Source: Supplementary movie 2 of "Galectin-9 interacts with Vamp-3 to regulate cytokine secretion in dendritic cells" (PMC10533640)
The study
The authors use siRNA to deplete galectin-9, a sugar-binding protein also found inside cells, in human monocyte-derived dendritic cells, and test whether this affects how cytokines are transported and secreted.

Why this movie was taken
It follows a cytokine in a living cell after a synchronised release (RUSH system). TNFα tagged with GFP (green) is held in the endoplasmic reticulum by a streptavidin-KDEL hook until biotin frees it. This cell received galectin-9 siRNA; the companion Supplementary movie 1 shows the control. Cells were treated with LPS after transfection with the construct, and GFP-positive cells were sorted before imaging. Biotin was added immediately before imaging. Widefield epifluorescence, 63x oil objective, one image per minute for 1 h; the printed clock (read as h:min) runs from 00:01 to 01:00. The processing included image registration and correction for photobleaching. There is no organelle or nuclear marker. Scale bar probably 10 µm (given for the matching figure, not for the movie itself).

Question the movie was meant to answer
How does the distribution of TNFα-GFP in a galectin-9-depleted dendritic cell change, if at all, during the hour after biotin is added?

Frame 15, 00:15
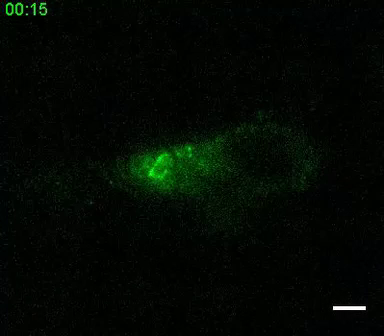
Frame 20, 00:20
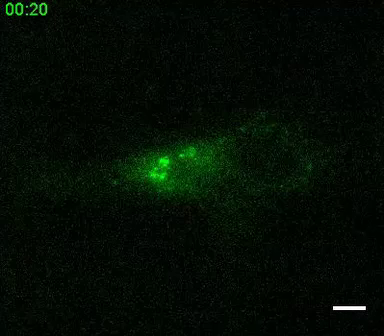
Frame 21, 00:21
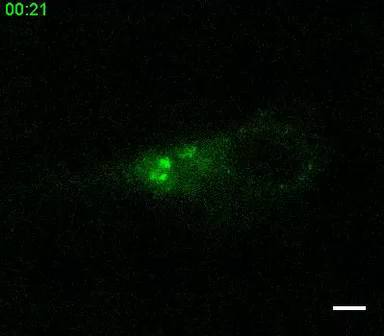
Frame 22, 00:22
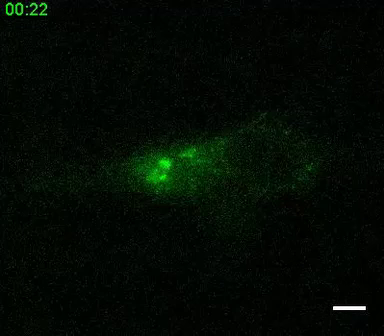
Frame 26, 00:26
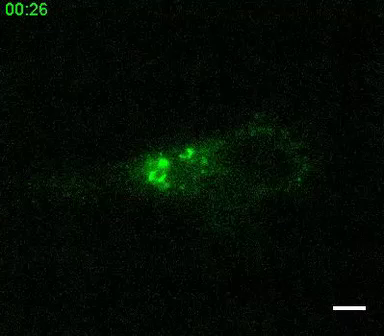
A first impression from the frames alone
TNFα-GFP stays in Golgi-like elements long after the companion control cell has emptied. Seen: from about 20 to 48 minutes the thick upper element and the arc/V beneath it stay bright and keep their places. By the notes, the control cell fills at a similar time and is nearly empty at 40 minutes. Known: RUSH cargo normally passes through the Golgi in tens of minutes. Inference: slower post-Golgi exit without galectin-9, or late ER cargo that keeps refilling the Golgi. This is the movie's main answer, so it is not unexpected, and it rests on one cell of each kind.

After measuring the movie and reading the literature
Cytokine lingers in Golgi without galectin-9: already reported
In the one filmed dendritic cell given galectin-9 siRNA, the released cytokine TNFα stays in bright Golgi-like bodies about 20 minutes longer than in the one filmed control cell, which the source paper already reports; the film does not show why.

The movie cannot test cause. There is one siRNA cell and one control, no Golgi marker, no rescue and no exit-only assay. What it can show is whether the bright bodies persist, and they do: in 1 of 1 siRNA cell and 0 of 1 control.

After biotin frees TNFα-GFP from the endoplasmic reticulum, the cytokine gathers in two main bodies beside the nucleus and a smaller one to the right. The upper body is 153 counts above its surround at 20 min, 180 at 40 and 173 at 48; the arc or V beneath is fainter but persistent. They drift by several pixels.

In the control, similar structures fill by about 19 min and have visibly gone by about 44. Fine-structure signal halves at 31-32 min in control and 50-51 in the siRNA cell, whichever of five thresholds is used. Giving the siRNA movie control-like clipping and saturation leaves it at 50-56.

Not every measure agrees. Whole-cell totals halve at about the same time, 32 against 33 min, but the siRNA total falls in one abrupt step between frames 30 and 31; with that step undone it does not halve. I think the step is a recording or processing jump, but cannot prove it. The share of signal in bright spots is similar in both cells by 41-48 min, and bright/median ratio is higher in control. Both are distorted by the control's clipped background.

Late in the film the siRNA cell fades as well as blurs, so 'halted' is too strong for this cell. Its bodies also peak about 8 min later than the control's, so slow arrival may contribute. Slowed exit is the best single reading for this pair, at about 45%, resting mainly on the paper's group data; ordinary differences between two cells and late filling remain serious rivals.

The paper already states the result. Fig. 5B shows snapshots corresponding to these movies, Fig. 5C a two-donor time curve, and Fig. 5D-F more overlap with GM130 at 30 min. Fig. 4 and S6 support this, with overlapping individual cells in Fig. 5F and S6C; Fig. 7 adds Vamp-3 moving towards Golgi areas. S7B shows TNFα overlapping GM130 in both conditions once Golgi inhibitors are added. The nearest outside result I opened is TNF held in the macrophage Golgi when Rab6 is inactive; delayed Golgi export has also been shown with RUSH in β-cells.

What is left is a caution about one cell: delay rather than arrest, with possibly late arrival. It needs many cells, raw data, a marker and a 20 °C block-release.

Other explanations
Main-cause shares for this pair of cells, summing with the 45% above to 100%.
1. Ordinary cell-to-cell or expression difference, 25%. For: one cell each, different shapes; overlapping points in Fig. 5F/S6C. Against: group means differ in the paper.
2. Late filling or refilling from the ER, 20%. For: siRNA elements peak at about 27-29 rather than 19-20; the surround of the upper element falls from 85-99 (most frames to 13) to about 58 (40-48) while the element plateaus. Against: the plateau outlasts most of that fall, though the 30-31 step makes the fall hard to read.
3. Display, bleach-correction or focus artefact, 5%. For: control clipped and saturated, intensity step at 30-31, late blur. Against: control elements visibly vanish, and half-times survive threshold changes and simulated clipping/saturation. 
4. Cargo held in a perinuclear post-Golgi compartment, 5%. No marker in movie; fixed GM130 data at 30 min argue against it but do not cover 40-50 min.
Separate point: a complete halt, the paper's word, is unlikely in this cell (about 10%) because signal fades late; bleaching and defocus could mimic this.

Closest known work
PMC10533640 (source, opened in passages and figures): nearest; same experiment, same claim, plotted. Nothing of the main claim is left as new; only the 'delayed rather than halted, possibly late-filling' detail, from one cell, is not stated in what I read. PMC3578815 (opened, passages): in LPS-treated macrophages inactive Rab6 leaves TNF in the Golgi and Rab6 depletion reduces surface delivery and release; same cargo and step, different regulator; it notes that perturbing post-Golgi transport did not cause dramatic TNF build-up. PMC10063606 (opened, passages): RUSH proinsulin shows delayed Golgi export in rodent diabetes models, tested after a temperature block; same assay, different cargo and cell. PMC9861033 (abstract only): kinetics of Golgi exit. Other galectin searches gave no second paper on galectin-9 and TNF Golgi exit.

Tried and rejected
Whole-cell total as retention measure: gives similar half-times (32 vs 33) but is unusable because of the 30-31 step and the control total rising before it falls. Bright-spot share and bright/median ratio: do not separate the cells late, or point the other way; denominators depend on clipping. My noise-only control for the share was itself contaminated (0.42 in control at frame 20), so it settles nothing. Clipping plus saturation as the whole explanation: rejected by simulation. Uniform defocus as the whole late loss: not sufficient, since the upper element keeps its width while others blur; local tilt not excluded. Corner neighbour in control as bleaching reference: too dim and noisy (5-14 counts).

